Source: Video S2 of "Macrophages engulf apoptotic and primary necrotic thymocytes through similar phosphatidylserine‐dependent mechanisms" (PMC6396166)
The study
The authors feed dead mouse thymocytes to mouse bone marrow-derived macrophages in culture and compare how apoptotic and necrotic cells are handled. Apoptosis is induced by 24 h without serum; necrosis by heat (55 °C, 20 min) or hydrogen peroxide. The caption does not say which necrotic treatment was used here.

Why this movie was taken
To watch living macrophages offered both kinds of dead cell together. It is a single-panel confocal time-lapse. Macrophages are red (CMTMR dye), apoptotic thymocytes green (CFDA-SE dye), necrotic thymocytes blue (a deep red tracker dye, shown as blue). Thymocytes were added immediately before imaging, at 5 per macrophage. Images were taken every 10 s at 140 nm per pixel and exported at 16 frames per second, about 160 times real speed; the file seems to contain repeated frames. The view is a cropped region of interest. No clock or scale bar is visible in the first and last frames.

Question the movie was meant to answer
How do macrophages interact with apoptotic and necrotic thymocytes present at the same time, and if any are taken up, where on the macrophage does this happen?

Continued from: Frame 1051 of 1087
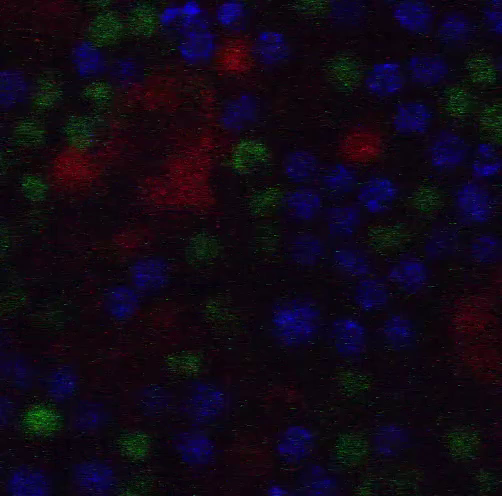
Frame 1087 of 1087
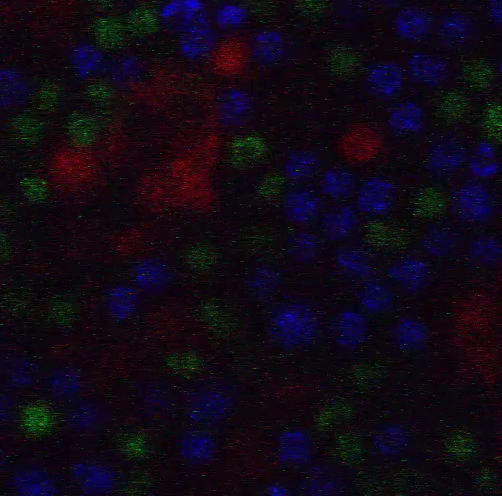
The central macrophage ends the movie, at about 14.3 minutes (counting distinct images at 10 s), still without confirmed uptake of either kind. This last interval covers only two new images. CMTMR in its body changes little, and the straight margin draws back slightly more. The necrotic thymocyte near that margin slides along it rather than closing in, and no cup forms. The ring-like apoptotic thymocyte shifts along the margin with its gap intact, and the one that stalled below moves slightly away, so neither was held firmly.

The apoptotic cells above the lobe remain associated, which supports tethering without showing engulfment. The dim necrotic cell at the upper border stays outside the main CMTMR signal. Elsewhere, thymocytes of both kinds still come into focus or fade, so settling and depth changes continue.

In this plane, the macrophage migrates and touches dead cells without completing a visible cup. Where it would internalise either kind remains unresolved, and uptake at another depth cannot be excluded.

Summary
Bone marrow-derived macrophages search their surroundings by protruding, attaching and retracting. From other work, phosphatidylserine and other ligands on dead cells trigger actin-driven engulfment. Here, dead thymocytes of both kinds settled and rearranged around one central macrophage. The file holds only 87 distinct images, so at 10 s each the movie spans about 14 minutes (longer if images were dropped on export). For the first 4 minutes, contacts were loose. The upper lobe then followed or pushed an apoptotic thymocyte, which left the plane by about 7 minutes without a cup.

The macrophage moved toward its upper-lobe side throughout, about 18 µm or over three thymocyte diameters, and its visible area grew by about a quarter by about 8 minutes. From about 5 minutes its upper edge spread as a dim sheet onto nearby dead cells. A flattened apoptotic cell and then a necrotic one dimmed beneath or within CMTMR, and a second apoptotic cell was pushed ahead of the edge and faded last. Apoptotic and necrotic reference cells lost roughly a third and a quarter of their signal late on, less than these cells lost. But the necrotic cell stayed traceable and reappeared outside the edge, and the first apoptotic cell's remnant seems to slide to the margin. No rim closed.

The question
This movie answers the question partly. Macrophage and dead cells of both kinds come close together, and several stay beside it against local drift, which suggests tethering. The same part of the macrophage, its advancing upper border beside the lobe, meets both kinds. An apoptotic thymocyte overlaps CMTMR there from about frame 427 and fades in frames 551–700; a necrotic one overlaps in frames 601–977; a second apoptotic cell fades there by frame 951.

If uptake happens, this shared border is the likeliest site for both kinds. Completed uptake is not shown: the necrotic cell emerges outside by frame 1051, and neither apoptotic cell has a closed rim or retained cargo. Capture at another depth remains possible.

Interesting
1. Thymocytes of both kinds dim where the macrophage's edge advances over them, and a necrotic one regains signal on the outer side (frames 551–1051). Membrane sliding over or under cells, with a change in depth, explains this best; shallow capture and release, or uptake of an apoptotic cell, remain possible. Fluorescein-type dyes such as the CFDA-SE product dim in acid, but the apoptotic cell faded within about a minute, before any rim closed, so phagosome acidification is an unlikely cause. Moderate confidence. Test with z-stacks, a pH-insensitive label, and cytochalasin D.

2. The macrophage migrates toward its upper-lobe side, where apoptotic cells are common, and apoptotic neighbours shift with it (frames 1–1051). At 10 s per image this is a little over 1 µm per minute. Movement is certain, the speed depends on the image interval, and attraction to apoptotic signals is a guess, since one macrophage could choose that direction by chance. Test by tracking many macrophages beside apoptotic or necrotic clusters, with apyrase to remove nucleotide signals.

3. One apoptotic thymocyte alternates between notched and ring-like CFDA-SE patterns while staying nearly in place (frames 265–1087). A dye-poor nucleus or vacuole may be rotating through the plane. Moderate confidence in a real compartment, low in its identity. Test with a DNA dye, membrane dye and z-stacks.

